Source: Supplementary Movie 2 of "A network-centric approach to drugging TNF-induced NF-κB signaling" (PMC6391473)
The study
The authors use gene-expression data and molecular docking to pick small molecules that might act on signalling from the TNF receptor to NF-κB, then test them by live imaging of pathway proteins in single human U2OS cells.

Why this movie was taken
It is part of the basic description of a reporter line, and no test compound is mentioned for it. CRISPR/Cas9 was used to fuse a fluorescent protein (EGFP) to the γ subunit of IKK (IKKγ, also called NEMO) at its own gene locus. The single greyscale panel shows this fluorescence, so brighter means more FP-IKKγ. Cells are exposed to TNF (10 ng/mL in the movie description; the related figure states 100 ng/mL). Images are wide-field epifluorescence, by the methods with a ×60 objective, one frame every 5 min; the printed clock runs from 0 to 70 min over 15 frames. Whether 0 min is exactly the moment of TNF addition is not stated. No scale bar is shown.

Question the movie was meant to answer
Where is FP-IKKγ in the cells, and does its distribution change over time with TNF, and if so when and how?

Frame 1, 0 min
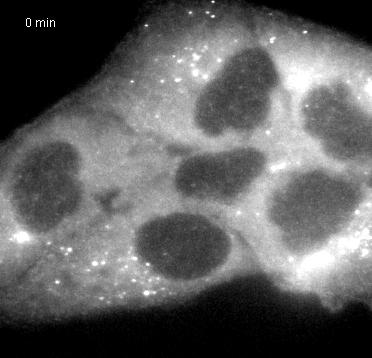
These U2OS cells carry a fluorescent tag on IKKγ (NEMO) at its own locus, so the signal should follow roughly native amounts of the protein. IKKγ is the regulatory scaffold that holds the kinases IKKα and IKKβ. From other work, TNF binding makes TNFR1 gather TRADD, RIPK1, TRAF2, cIAPs and LUBAC, which build K63-linked and linear ubiquitin chains. IKKγ binds these chains, concentrating IKK at the receptor, where it is activated. IKK then marks IκBα for destruction and frees NF-κB to enter the nucleus. The movie asks whether this recruitment can be seen as diffuse IKKγ condensing into spots, and how long the spots last.

For now the cells look largely unstimulated: most FP-IKKγ is spread through the cytoplasm of this contacting group and is much weaker in the nuclei, as expected for a soluble, mainly cytoplasmic complex. The brightest areas beside some nuclei may partly reflect thicker cytoplasm, since wide-field imaging sums light through depth.

Bright spots already exist, uneven in size and clustered in a few cytoplasmic regions. They are probably autofluorescent lysosomes or other vesicles holding tagged protein, rather than receptor complexes, though very early signalling cannot be excluded because the time of TNF addition is uncertain. Any response must be judged against them.

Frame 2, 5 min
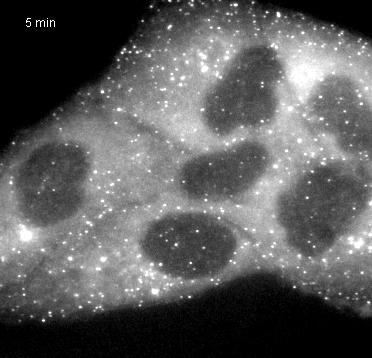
The cells have begun a rapid, synchronous response: within 5 min, FP-IKKγ has condensed from the cytoplasm into many small, separate spots in every cell in view, with the bright ones rising about sevenfold in number. This fits IKKγ binding ubiquitin chains newly built at TNF-bound receptors, though no receptor or ubiquitin marker is shown here. In other U2OS cells, stimulated IKKγ spots coincide with K63-linked chains, and they behave like liquid droplets (PMC9402427), so each spot is probably many IKK complexes condensed on one receptor assembly. The new spots are fairly uniform and scattered out to the thin cell margins, as expected for complexes at or just beneath the plasma membrane. Those over the nuclei probably lie on the membrane above or below, since wide-field imaging superimposes these layers.

Most IKKγ still looks diffuse, so only part of the pool seems to be recruited, and the nuclei stay dim. The lower-right cell loses nearly half its brightness beside its nucleus and changes its edge while its neighbours barely change, so it probably flattened or shifted, perhaps with some refocusing. That cannot explain new spots in every cell. The older, larger clusters partly persist, supporting their separate origin.

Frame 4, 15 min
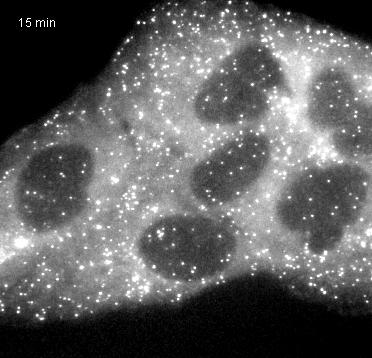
The cells drive IKKγ recruitment to a peak near 10 min, and by 15 min it has begun to ease. Between 5 and 10 min, the FP-IKKγ spots roughly doubled in number and brightened in every cell, including at the thin margins, as expected if more TNF receptors assemble complexes while ubiquitin chains on existing ones grow and capture more IKK. In another human cell line, TNF-induced IKKγ spots also peak at about 10 min (PMC9402427). At 15 min the spots remain abundant but are about 10-20% fewer, and many look fainter, so loss now outpaces assembly. The surviving spots are just as sharp, so defocus is unlikely to be the whole cause.

Deubiquitinases already present may be trimming the chains; CYLD, which travels with LUBAC and cuts both K63-linked and linear chains, is a good candidate (PMC7816137). Newly made A20 would probably come too late. Some spots now crowd beside nuclei, which might reflect receptor internalization, but the cytoplasm there is also thick. The nuclei stay dim and a large diffuse cytoplasmic pool remains, so recruitment still appears partial, with no sign of IKKγ entering the nucleus.

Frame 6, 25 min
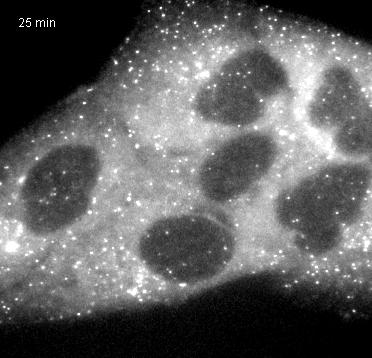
The cells are now dismantling their IKKγ assemblies faster than they build new ones. FP-IKKγ spots thin out step by step through 20 and 25 min in every cell, to roughly half their peak number, and many survivors are fainter. The loss is striking over the central nucleus, where about a dozen spots fall to one or two, although focus may hide some there. The spots fall relative to the diffuse cytoplasm around them, which bleaching would dim alike, so this is real loss from the assemblies and fits IKKγ returning to the soluble pool. The steady look of the diffuse signal is not itself evidence against bleaching, because each frame appears rescaled to similar brightness.

Probably deubiquitinases are trimming the chains while fewer new receptor complexes form; receptor internalization could contribute. Newly made A20 is still unlikely to explain a decline that began this early. In this study's RelA movie, NF-κB is already nuclear by about 18 min and remains so for roughly an hour, so a brief IKKγ pulse can precede a longer NF-κB response.

Loss is uneven: many spots remain at the upper margin, and the large cluster beside the left nucleus persists, again suggesting vesicles. The nuclei stay dim.

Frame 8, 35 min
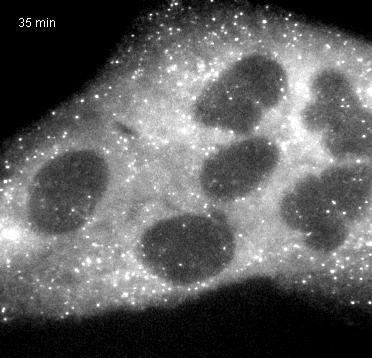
The cells have moved from rapid disassembly into a slow tail. Between 25 and 35 min, the number of FP-IKKγ spots hardly changes overall: they stay numerous at the upper margin and in the lower cytoplasm, but those seen over the nuclei fall by more than half. Those nuclear-level spots lie on thin membrane above or below the nuclei, so a small focus change could hide them without any real loss. Receptor assemblies are therefore not all gone half an hour in, whereas in another cell line TNF-induced spots vanished by about 27 min (PMC9402427). If TNF is still present, occasional new complexes may nearly balance those being dismantled. Alternatively, the survivors may be long-lived or internalized complexes, mixed with the vesicle-like spots present from the start. Spots rearrange too much between frames to measure individual lifetimes.

The large cluster beside the left nucleus blurs into a glow, probably through defocus, so small changes in spot number there mean little. From other work, NF-κB-induced A20 protein may start to accumulate around this time and could help keep signalling low, but nothing here shows it. The diffuse cytoplasmic pool still far outweighs the spots and the nuclei stay dim, so IKKγ shows no visible nuclear accumulation.

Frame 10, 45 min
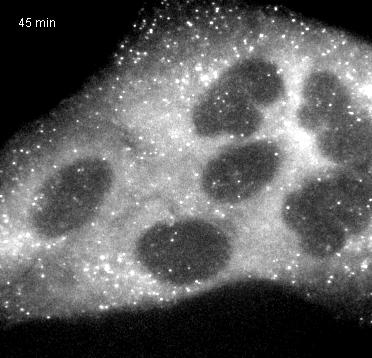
The cells remain in the slow tail, with IKKγ assembly and loss nearly balanced and no second wave of recruitment. FP-IKKγ spots hold steady in the cytoplasm between the nuclei, along the thin upper margin and in the lower cytoplasm, while the lower-right edge loses about a third of its spots. Over the nuclei, including the central one, spots become visible again after the low at 35 min; since the other regions do not rise with them, this is more likely refocusing on that membrane than renewed signalling.

The many spots in the thin margin, where there is little cytoplasm above or below, suggest that some surviving assemblies are still at or near the plasma membrane. Wholesale internalization toward the nucleus is therefore an unlikely explanation for the earlier decline, although peripheral endosomes would look the same. Continued TNF binding could be replenishing these sites while deubiquitinases clear others.

The glow beside the left nucleus resolves partly into separate spots again, supporting defocus as the cause of its blurring. The diffuse cytoplasmic pool still outweighs the spots and the nuclei stay dim, so most IKKγ remains soluble and cytoplasmic.

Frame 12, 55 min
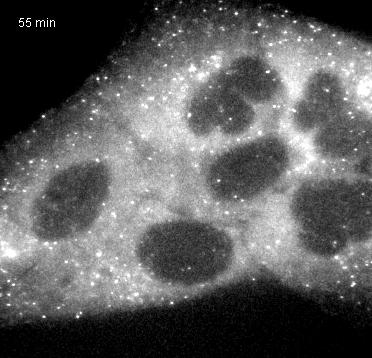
The cells again lose IKKγ assemblies faster than they replace them, so the near balance at 45 min was temporary. Over the central nucleus, several FP-IKKγ spots thin to about two by 55 min. Spots also become sparser over the left nucleus, between the nuclei and at the upper margin, where many survivors look fainter. Focus may account for part of the loss over the nuclei. At the margin the survivors are still sharp and the cell edge has barely moved, so real disassembly is the more likely cause there, although the diffuse signal also dims slightly.

The brighter clusters beside several nuclei persist, as expected if they are mostly the vesicle-like structures present before the response. With fewer receptor assemblies left, they make up more of the remaining punctate signal. By now, A20 induced by NF-κB could plausibly be helping to limit signalling, alongside deubiquitinases and falling receptor availability, but the reporter cannot distinguish these. The cytoplasm still holds a large diffuse pool and the nuclei stay dim, with no second wave of recruitment.

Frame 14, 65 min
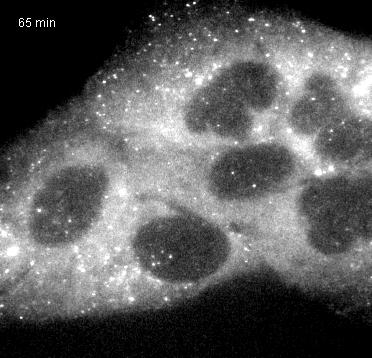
The cells are late in their recruitment response, with IKKγ assemblies still slowly lost and roughly a quarter to two-fifths of the peak number of FP-IKKγ spots left. Loss is now strongly regional: between 55 and 65 min, spots become sparser in the cytoplasm between the nuclei and nearly vanish from the lower-right edge, while the upper margin holds steady. The reason for this difference is unknown; remaining receptor complexes, peripheral endosomes or cell thickness could contribute. Some loss may also be defocus, because the lower-left cytoplasm blurs.

A small group of spots collects over the lower nucleus, and one or two remain over the central nucleus. These could be occasional new receptor assemblies or drifting vesicles, but the numbers are too small to indicate renewed signalling. Two large, bright bodies sharpen between the right-hand nuclei, within a region that was already bright; their size suggests vesicles rather than fresh receptor complexes.

The nuclei stay dim, and the diffuse pool still far outweighs the spots within the same frame. Since only a small share of the light was in spots even at the peak, exhaustion of IKKγ is unlikely to limit recruitment; fewer ubiquitin-bearing receptor complexes are the more probable cause. The total amount of tagged protein cannot be judged, because brightness appears rescaled.

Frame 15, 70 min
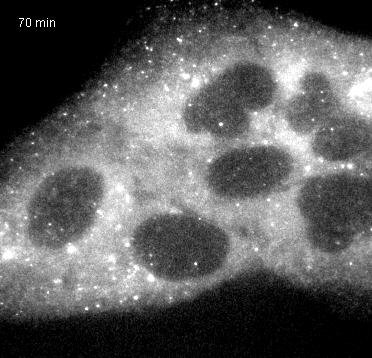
The cells end the movie with their IKKγ recruitment mostly spent but not completely gone. The small group of FP-IKKγ spots over the lower nucleus has largely broken up and the two bright ones over the central nucleus are gone, leaving faint specks, while a bright one now sits over the bilobed nucleus above. Such isolated turnover suggests occasional assembly or moving vesicles, not a second wave. Small spots still dot the thin upper margin, at a little under half their peak number, whereas the cytoplasm between the nuclei keeps about 15% and the lower-right edge almost none. A few receptor complexes may therefore persist at the margin, perhaps fed by remaining TNF.

Larger bright bodies now stand out beside the left and lower nuclei, and those between the right-hand nuclei have shifted. Their size and mobility fit vesicles, though refocusing could contribute.

Overall, IKKγ recruitment was a pulse: evident by 5 min, highest near 10 min, easing by 15 min, about halved by 25 min, then tailing off. The persistent diffuse pool and dim nuclei, at about half the cytoplasmic signal throughout, fit reversible, cytoplasmic recruitment. The movie cannot show whether deubiquitinases, A20 or receptor loss ended it.

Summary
IKKγ is the scaffold of the IKK complex. From other work, TNF-bound receptors build ubiquitin chains that bind IKKγ and concentrate IKK where it is activated, which leads to IκBα destruction and NF-κB release. In this movie, the cells start at 0 min with FP-IKKγ mostly diffuse in the cytoplasm, dim nuclei and a few clustered bright spots, probably vesicles. By 5 min, every cell in view has gathered part of its IKKγ into many small spots, reaching out to the thin margins. Recruitment is highest near 10 min, eases by 15 min and is about halved by 25 min. Numbers then nearly hold to 45 min and decline slowly, leaving roughly a fifth to a third of the peak at 70 min. This tail is uneven: the upper margin keeps a little under half its peak number, the lower-right edge almost none. A large diffuse pool remains and the nuclei stay at about half the cytoplasmic signal, so recruitment appears partial, reversible and cytoplasmic. Deubiquitinases, receptor loss and, later, A20 may all help end it, but none is visible here.

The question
FP-IKKγ is mainly diffuse in the cytoplasm, with little nuclear signal and some bright spots before the main response. After TNF, it redistributes into many small cytoplasmic or membrane-associated spots, evident by 5 min, highest near 10 min and about halved by 25 min, with a tail to 70 min. The movie answers where and when clearly: compare 0, 5, 10, 25 and 70 min. It answers how only partly. Fast, synchronous spot formation fits capture by receptor-built ubiquitin chains, and in other U2OS cells such spots coincide with K63-linked chains (PMC9402427), but no receptor or ubiquitin marker, nor untreated control, is shown here. Uncertain addition time, 5-min sampling and focus changes limit exact timing and spot lifetimes. Brightness appears rescaled between frames as the image grows noisier, so bleaching and the total amount of FP-IKKγ cannot be judged; only spots relative to their surroundings can.

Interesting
Some nuclei change outline while others hold their shape. The uppermost nucleus has a shallow notch at 0 min and deep clefts by 55 min, while the lower one stays oval; the left one narrows by about 50 min and then rounds again. Cytoskeletal forces may be folding them, or they may be rotating. The change is clear, its link to TNF very uncertain; 3D imaging of lamin and actin with and without TNF would test this.

Spots persist in the thin upper margin at 70 min, while the lower-right edge has nearly cleared. The survivors could be continuing receptor signalling or peripheral endosomes; I am fairly sure they persist, but unsure what they are. Labelled TNF with an early-endosome marker, TIRF imaging and TNF washout could separate these.

Larger bright bodies stand out beside the left and lower nuclei at 70 min. They could be lysosomes or autophagosomes holding tagged protein, though refocusing could explain their appearance, so confidence is low. LAMP1 and LC3 markers, z-stacks and untagged cells as an autofluorescence control would help.

